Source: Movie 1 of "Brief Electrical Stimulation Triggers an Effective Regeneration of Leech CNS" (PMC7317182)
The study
The authors isolate short chains of two ganglia from adult medicinal leeches (Hirudo medicinalis), label single identified neurons with fluorescent dye, cut one of the two connectives, and follow regrowth over 72 h with and without brief electrical stimulation.

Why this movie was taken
It illustrates the labelling method. A living ganglion, pinned ventral side up, is filmed with a sharp glass micropipette filled with 5% Fluoro-Ruby, a fluorescent dextran dye; bright signal is the dye. The target is a Retzius neuron, one of a pair of the largest cells in the ganglion, on its mid-ventral surface, recognised by location and size. Dye is driven out of the pipette with a positive current of 15 nA. No electrical stimulation treatment is shown. Single panel, yellow-tinted; the paper does not say what the dark masses near the ganglion are. The printed clock runs from 00:00:45 to 00:01:20 (apparently h:min:s). No scale bar.

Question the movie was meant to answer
Does dye from the electrode label a cell in the ganglion, and if so when, where and how far does the signal extend?

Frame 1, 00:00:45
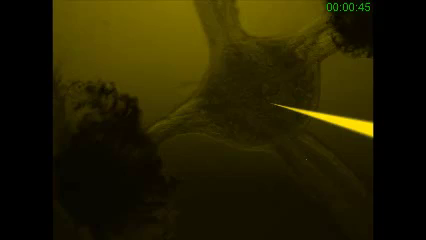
The ganglion is one segmental unit of the leech nerve cord: neuronal cell bodies packed in a rind around a synaptic neuropil. Broad, pale tracts leave two opposite ends, probably the connectives to neighbouring ganglia, and the side branches running toward the dark masses are probably nerve roots. Those masses may be pigmented body tissue left around the roots, but this is a guess.

Retzius neurons are known from other work as large, serotonin-releasing cells. Each soma sends a single process into the neuropil, which branches into axons in the roots and connectives. The two cells of a pair are electrically coupled, but dextran is generally too large to cross gap junctions, so dye placed inside one should stay there and spread along its own processes. The test is whether positive current can carry dye across the membrane-piercing tip into one soma.

At this moment no neuron is visibly labelled. Fluoro-Ruby shines only within the pipette, whose tip lies over the central part of the ganglion, where a Retzius soma is expected, while the surrounding cells remain dark. The electrode may be touching the target or already inside it; without a voltage record the frame cannot tell, and it shows no sign of dye leaking into the tissue.

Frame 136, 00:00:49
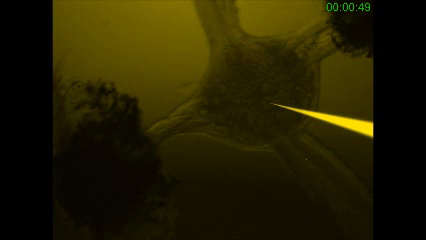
No neuron has taken up visible dye in these four seconds: Fluoro-Ruby still ends at the pipette tip, and the cell bodies around it stay as dark as before. The dextran is a large molecule that leaves a very fine tip slowly unless current drives it, so the simplest reading is that the current is still off or has only just begun. Too little dye inside the cell to see, or dye escaping outside the membrane and being diluted, would look the same.

The ganglion also holds still, with no visible advance of the tip or dimpling of the tissue, so this interval shows no sign of a penetration. In other work, muscle fibres in leech connectives can shorten the cord, but the pinned tissue shows no such pull here. The steady darkness gives a baseline: a later glow beside the tip could be attributed to newly delivered dye.

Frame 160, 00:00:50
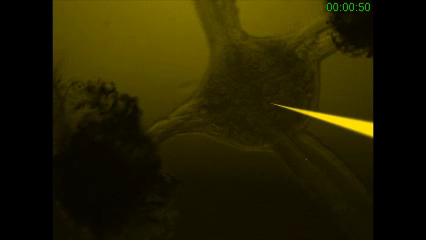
[clock 00:00:50] The ganglion did not visibly change in this second: no soma brightens beside the tip, Fluoro-Ruby still ends inside the pipette, and neither the cell bodies nor the tip shifts. Any dye that has left the electrode is still too little, or too dilute, to stand out against the dim tissue.

This extends the dark baseline to about five seconds and argues against a gross leak, because a damaged or wide tip would probably build up a haze of dye around itself. It does not settle whether the tip is inside the Retzius neuron. A large soma dilutes the first dextran to arrive, so even a cell already penetrated and receiving current could stay dark for a short time.

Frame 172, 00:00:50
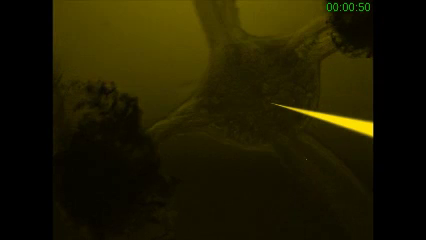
No neuron takes up visible dye within this second: Fluoro-Ruby still stops at the pipette tip, and no soma or process near it stands out from its neighbours. The ganglion, roots and connectives also keep their positions, so there is still no sign of the tip pushing further in or of the tissue contracting.

The tissue does look darker, but the empty bath dims with it while the dye in the pipette stays as bright, so the background illumination has probably been turned down and the cells themselves have not changed.

This matters for reading the injection, because a little dextran in a soma could have been hidden by the brighter background. The earlier frames therefore exclude only fairly strong labelling, and the baseline is best taken again from here. The absence of a glow against this dimmer background slightly strengthens the case that little dye has left the tip.

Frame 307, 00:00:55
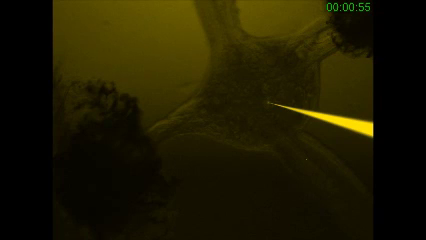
Fluoro-Ruby starts to leave the electrode in this interval, but no neuron is labelled yet. A first trace appears at about 00:00:52, just beyond the visible end of the pipette, becomes a faint point by 00:00:53 and brightens continuously to the end of the interval. It lies about 3% of the ganglion's width ahead of the last visible dye in the glass. It is far smaller than the large soma expected of a Retzius neuron, and no cell outline or process lights up around it.

The pipette does not advance and the ganglion does not move as the point appears, so a new penetration at this moment is unlikely. More probably the finest part of the tip, too thin or dim to see, was already in place, and the current has now begun to carry dextran out of its mouth. The steady brightening also fits release better than a single change of focus.

Inside a cell, slow diffusion of this large molecule through crowded cytoplasm would initially keep it near the tip. Dye trapped outside the membrane could look the same. Growth of the point into a soma-shaped glow would support injection, whereas a spreading haze would suggest a leak.

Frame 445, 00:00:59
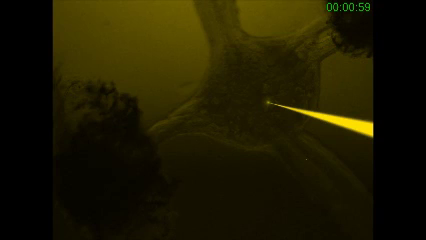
Fluoro-Ruby continues to leave the electrode and build up in the tissue at its mouth. The point at the tip brightens steadily over these four seconds and gains a faint, compact halo, while the tip and ganglion stay in place. The gradual rise suggests the positive current is on, pushing the positively charged dye-dextran out faster than it disperses.

The visible halo spans only about a twentieth of the ganglion's width and has no cell-like edge. It is much smaller than expected for a Retzius soma, the largest in the ganglion and up to about 75 µm across in another leech species (PMC4989888). Dye held near its source fits early filling of a large cell, where cytoplasm slows the dextran and the membrane retains it. A small pocket of dye outside the membrane remains possible. No process, neighbouring cell or connective is labelled, so delivery is supported, but labelling of a whole neuron is not yet shown.

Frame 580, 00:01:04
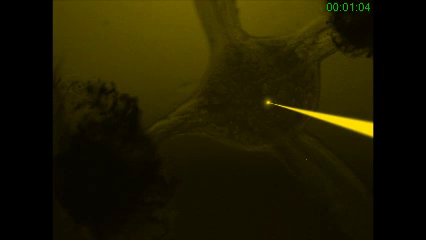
Fluoro-Ruby now accumulates faster at the electrode mouth, and the result looks increasingly like a neuron beginning to fill. At about 00:00:59 the brightening rate roughly doubles, then stays nearly constant, while the tip and ganglion do not move. The current may have been raised, or a partly blocked tip may have cleared; the frames cannot say which.

The nearly straight rise after this step is informative. Dye leaving at a constant rate into open fluid should soon level off close to the source, because diffusion carries it away as fast as it arrives. A build-up that continues for seconds fits slow spread through crowded cytoplasm, binding there, or retention by a membrane. A further slow rise in tip output, or dye trapped in a pocket outside the cell, could also produce it.

The visible halo reaches about a twelfth of the ganglion's width, but mostly because the whole glow is brighter: its profile hardly changes, so the dextran has not clearly spread outward. It fades without a cell-like edge, and scattered light may widen it. No process, partner cell, root or connective is visibly labelled, so any filling remains local to the tip.

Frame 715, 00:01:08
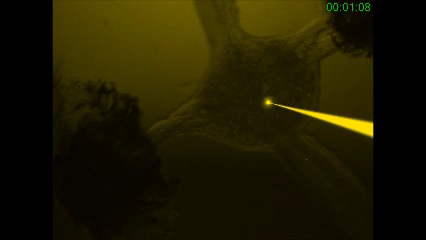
Fluoro-Ruby continues to build up at the same spot, consistent with a neuron still filling from the electrode. The halo strengthens at a nearly constant rate over these four seconds, with no jump, while the tip stays still. That steadiness suggests continuous current-driven delivery rather than a burst from a broken tip. The core has reached the camera's limit, so its apparent widening says little about how far dye has travelled.

The dimmer halo keeps nearly the same fall-off with distance, with only slight broadening close to the core. Dextran is therefore accumulating near the tip more than it is moving outward, as expected if cytoplasm slows or binds it, although light scattered from a very bright small source would give a similar glow. The visible patch, about a ninth of the ganglion's width, has no sharp cell border and does not yet show dye reaching a soma membrane.

No stream spreads between neighbouring cells, which counts against a gross leak, although a small extracellular pocket remains possible. No primary process, root, connective or partner soma is visibly labelled.

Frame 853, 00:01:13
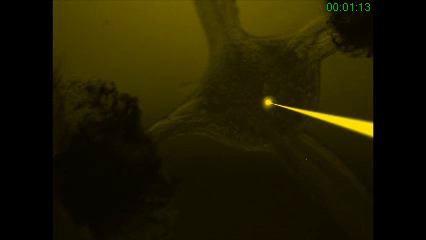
The neuron at the electrode tip probably continues to fill, as Fluoro-Ruby keeps accumulating there. The unsaturated halo brightens steadily for most of these five seconds while the tip and ganglion stay still, so the current is probably still delivering dye.

The visible patch now spans about an eighth of the ganglion's width, close to the size expected of a large soma, but that width is not a dye front. Most of the apparent growth comes from a brighter glow and a core at the camera's limit; the halo still falls off almost as before, with modest broadening near the core. The dextran therefore still looks concentrated around the tip, either because crowded cytoplasm slows or binds it, or because scattered light from a small bright source dominates the glow.

The rounded outline fits dye within a soma, but no sharp membrane edge appears, so an extracellular pocket is not excluded. The primary process, partner soma, roots and connectives remain visibly unlabelled. Dark processes do not argue against an injection, because dextran usually needs much longer to travel along axons.

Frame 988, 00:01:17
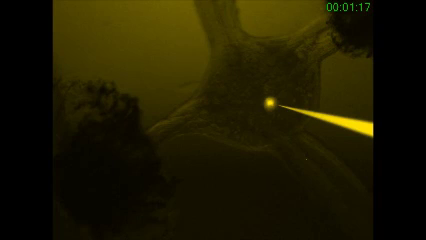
The labelled patch now holds its Fluoro-Ruby without the electrode, the strongest evidence so far that a neuron has been filled. The glow stops rising at about 00:01:13, roughly a second before the pipette begins to pull back late in 00:01:14, so the current was probably switched off first. By 00:01:16 a dark gap separates pipette and glow.

The patch is drawn about 2% of the ganglion's width toward the retreating pipette, and the surrounding cells follow less than half as far. This suggests that the soma or its sheath clung to the glass and pulled on its neighbours, although a focus change could contribute. After the gap opens the patch keeps most of this shift.

The glow therefore comes from dye in the tissue, not from dye inside the tip. Its brightness is essentially unchanged by the separation, with no streak or haze, so the membrane has probably closed around the puncture without a large leak. The patch is still about an eighth of the ganglion's width, now with a slightly steeper edge, which fits a large soma such as a Retzius cell.

A second or two of retention cannot exclude an extracellular pocket. The core remains too bright for the camera to show how evenly dextran fills the cytoplasm, and no process, partner soma, root or connective is visibly labelled.

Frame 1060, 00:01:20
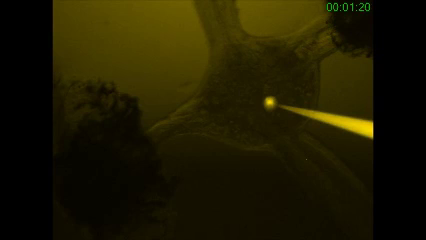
The neuron appears to keep its Fluoro-Ruby after the electrode has left, so the label now looks more like a filled soma than a deposit at the tip. About four seconds after the gap opened, the patch is still round and about an eighth of the ganglion's width, with no haze or trail. Dye free between cells would probably have started to spread, so this favours an intact, resealed membrane, although a confined extracellular pocket cannot be fully excluded.

The patch drifts part of the way back toward its place before withdrawal, and the surrounding tissue returns almost fully. This fits elastic recoil after the pull.

From about 00:01:18 the core dims by less than a tenth and the total glow by about 5%. Dextran may be evening out through the cytoplasm now that delivery has stopped, but the pipette blurs over the same seconds, so refocusing, or lifting of the pipette, could explain the dimming and part of the drift.

The movie thus supports local labelling of one cell, with a first trace at about 00:00:52. Position and size fit a Retzius neuron but do not prove its identity. No process, partner soma, root or connective is visibly labelled by the end; filling the axons would need much longer.

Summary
The leech ganglion holds large neuronal somata around a central neuropil. Positive current should push Fluoro-Ruby dextran out of a fine pipette, and an intact soma membrane should retain it. From 00:00:45 to about 00:00:51 no cell was visibly labelled, although brighter illumination before about 00:00:50 could have hidden faint dye. At about 00:00:52 a first trace of dye appeared just beyond the visible pipette end, without any advance of the pipette, so the tip was probably already in place when release began. Build-up was slow until about 00:00:59, when its rate roughly doubled, and it then continued steadily to about 00:01:13, probably as a soma filled faster than dextran could spread through cytoplasm. The visible patch widened mainly because it brightened, so the true dye front is unknown. The glow stopped rising about a second before the pipette began to withdraw late in 00:01:14. By 00:01:16 a gap separated pipette and patch. Withdrawal pulled the patch slightly toward the glass, and it then partly recoiled. It kept nearly all its signal to 00:01:20, with no trail or haze, so the membrane probably resealed. Neighbouring cells, roots and connectives stayed visibly unlabelled.

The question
Partly. Dye from the electrode labels a discrete spot in the central ganglion, most likely one soma. Labelling is absent at 00:00:50, first detectable at about 00:00:52, clear at 00:00:59 and strong at 00:01:13. At 00:01:20 a round patch about an eighth of the ganglion's width remains, separate from the pipette; this is the best evidence that a cell holds the dye. The signal extends no further: no process, partner soma, root or connective is visibly labelled. Position and size fit a Retzius neuron, but no voltage record confirms penetration or identity, the glow includes scattered light, and a confined extracellular pocket is not fully excluded. Axon filling was not filmed.

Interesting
1. The bright core persists after withdrawal and sits off-centre, with dimmer signal reaching about a third further on one side. Dextran may be binding or spreading slowly near the injection site, or filling cytoplasm unevenly around the nucleus. Confidence is low, because saturation and focus could contribute. Confocal time-lapse with a nuclear stain would test this.

2. The patch shifts toward the pipette by about 2% of the ganglion's width during withdrawal, with nearby tissue following less than half as far, then moves part of the way back. The soma or its sheath may have clung to the glass and recoiled incompletely. Confidence is moderate, because refocusing could contribute. Filming at fixed focus with a membrane dye, while recording input resistance, would show adhesion and resealing.

3. No partner soma lights up, although Retzius pairs are known to be electrically coupled (PMC4989888). Dextran may be too large for their junctions, as in mouse motoneurons, where Neurobiotin crosses but dextran does not (PMC6397217). A few seconds is too short to judge, so confidence is low. Co-injecting Neurobiotin with the dextran and comparing both somata hours later would test this.

4. Dye build-up accelerates abruptly at about 00:00:59 while the pipette stays still. The current may have been raised, or a partly blocked tip may have cleared. Confidence in the step is moderate and in its cause low. Recording injected current and electrode resistance alongside the fluorescence would distinguish these.

